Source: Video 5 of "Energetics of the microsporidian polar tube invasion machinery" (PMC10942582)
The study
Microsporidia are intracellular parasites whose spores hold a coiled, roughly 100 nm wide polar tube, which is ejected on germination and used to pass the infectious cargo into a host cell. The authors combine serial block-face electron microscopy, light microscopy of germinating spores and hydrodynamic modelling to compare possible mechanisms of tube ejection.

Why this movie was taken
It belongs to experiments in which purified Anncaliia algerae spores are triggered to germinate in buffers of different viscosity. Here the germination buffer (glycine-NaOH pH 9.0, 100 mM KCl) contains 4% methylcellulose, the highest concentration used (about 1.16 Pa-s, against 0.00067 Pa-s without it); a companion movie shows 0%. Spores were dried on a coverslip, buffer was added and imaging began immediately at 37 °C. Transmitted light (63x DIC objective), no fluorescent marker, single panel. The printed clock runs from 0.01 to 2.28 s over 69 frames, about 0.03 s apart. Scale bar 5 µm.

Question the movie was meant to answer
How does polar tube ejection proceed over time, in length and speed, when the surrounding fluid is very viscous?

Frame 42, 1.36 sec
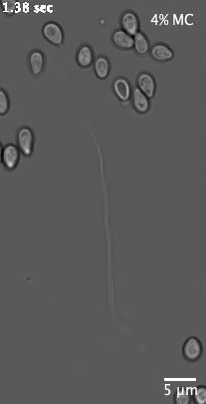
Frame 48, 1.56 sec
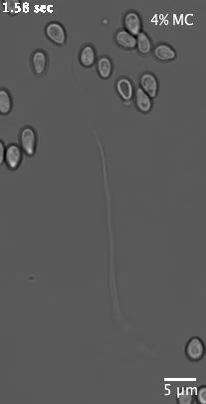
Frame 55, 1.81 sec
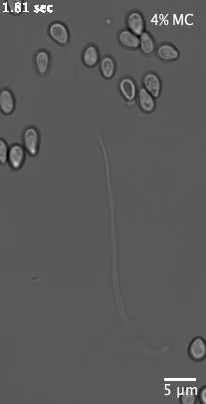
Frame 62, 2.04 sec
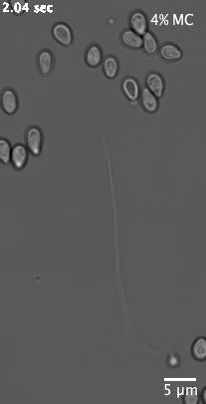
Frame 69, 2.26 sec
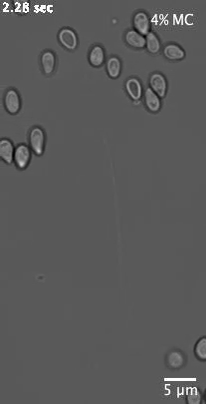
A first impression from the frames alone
The emptied spore is pulled about 1 µm toward its tube; the thick medium could turn this movement into a force measurement. Frames: the spore barely recoils while its tube is ejected at up to about 200 µm/s, yet it moves about 0.9-1.1 µm along its axis toward the tube at 2.01-2.28 s, while neighbours, distal shaft and cargo only drift. Calculation: Stokes drag on a body of about 1.5 µm radius at 4-5 µm/s in 1.16 Pa·s is of order 0.1-0.2 nN. This is rough, because methylcellulose may shear-thin and adhesion to glass would add to it. Inference: pressure may hold the tube stretched, and discharge lets it shorten elastically. The summary noted the movement, but not that it gives a tension estimate, or that the spore resists recoil during launch yet yields during discharge.

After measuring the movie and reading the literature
Emptying spore is tugged toward its own tube
In both movies measured, one in thin and one in very thick fluid, the shell of a microsporidian spore jumps about 1 µm toward its tube as its contents come out, which fits a small tube shortening already reported but does not give a usable force.

Untested first: whether the tube itself shortens here could not be measured. It loses contrast at the critical moment, and patch matching along it failed in both movies. What follows about cause is inference.

What is seen is firm but small in number: 2 of 2 spores, one in thick and one in thin buffer. A microsporidian spore fires its tube, pauses, then empties through it. In thick buffer the fired spore is still for the half second before emptying, then moves 1.10 µm toward its tube over frames 60-69 while neighbours stay within 0.07 µm. Both ends of the shell advance together and its outline keeps its size, so this is not an apparent shift from vanishing contents. It begins as the cargo droplet grows at the far end. Launch recoil is no more than about 0.1 µm. In thin buffer the spore moves 0.84-0.93 µm, depending on the reference neighbour, also at cargo exit. That movie is less clean: the spore creeps 0.14 µm beforehand and its nearest neighbour shifts 0.11 µm.

The paper prints two relevant kymographs. One, Fig 5A, shows an uncommented step toward the cargo; the other, Fig 1E, shows no clear step. In Fig 5B the distance from spore to nuclei falls after its peak in 4 of 4 traces, which fits but could include cargo movement.

The likely cause is in print. Jaroenlak and colleagues reported 3% tube shortening in A. algerae after cargo ejection, and a V. necatrix study describes a tube wall that contracts after stretching round cargo. Displacement here is about 2% of roughly traced tube lengths. Straightening of unseen proximal bends, or release from the glass, remain possible. The reader's idea of a pressurised tube was not tested, and the paper's preferred model has negative pressure in the spore.

The force estimate is not supported. Half-times are 0.108 and 0.091 s in equal windows despite a nominal 1,700-fold viscosity difference, so a drag reading would need forces differing as widely. The viscosity used also belongs to 1000 per second; at the gentle shear round a moving spore the paper's curves give about 20-40 Pa·s. Either something internal sets the pace, or fluid at the spore differs from the bulk. One spore per condition cannot choose.

What remains new is modest: the displacement and timing of the spore in two events, and a two-spore hint that bulk viscosity matters little. The deposited recordings could settle that.

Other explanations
(a) Taking up proximal bends, no material shortening (about 25%). For: sideways shifts of the visible shaft in the main movie. Against: published length loss. Not separated here, because the nearest 17 µm of tube is invisible; both may act.
(b) Release of spore-glass adhesion, freeing a spore already under tension (about 10%). For: stillness before discharge in the main movie. Against: timing at cargo exit in 2 of 2. Adhesion was not measured.
(c) Shell buckling moving the apparent centre (under 4%). The paper finds all emptied spores buckled. Both edges advance by about the same amount and in-plane size is kept; out-of-plane buckling is untested but would not advance both edges.
(d) Drift, focus or fluid flow (about 1%): neighbours within 0.07 µm in the main movie, up to 0.11 µm in Video 4 against 0.84-0.93 µm.
(e) Jet thrust: negligible by inference, and a forward jet would push the spore backward.

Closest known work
Nearest: PMC7526891 (opened, passages read). Same species and lab; tube shortens after cargo ejection by 3% in A. algerae, 24% in E. hellem, 5% in E. intestinalis, spread along the tube in E. hellem, and it cites an earlier A. algerae report. Left as new: the spore's displacement, its time course within about 0.3 s, and a two-spore comparison across viscosity; no such passage was found.
PMC10931468 (opened, passages): V. necatrix tube shortens after cargo emergence; wall stretches round cargo and contracts. No spore movement found.
PMC10468886 (opened, passages): review, tube rapidly shortens once sporoplasm is released.
PMC12585474 (opened, short abstract, no match).
PMC10381864, PMC10865828, PMC10229552: search results only, not opened.

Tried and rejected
Centroid-shift artefact: rejected by both edges. Drift: rejected by 7 neighbours in the main movie and by three separate references in Video 4. Frozen frames: none. Launch recoil: no more than about 0.1 µm, near noise. Tube marks before and after discharge: attempted in 5 patches, failed from contrast loss, inconclusive. Sideways ridge shift: weak, and the lower part had an earlier trend. Drag as a force gauge: not supported by Video 4 or Fig 3D.

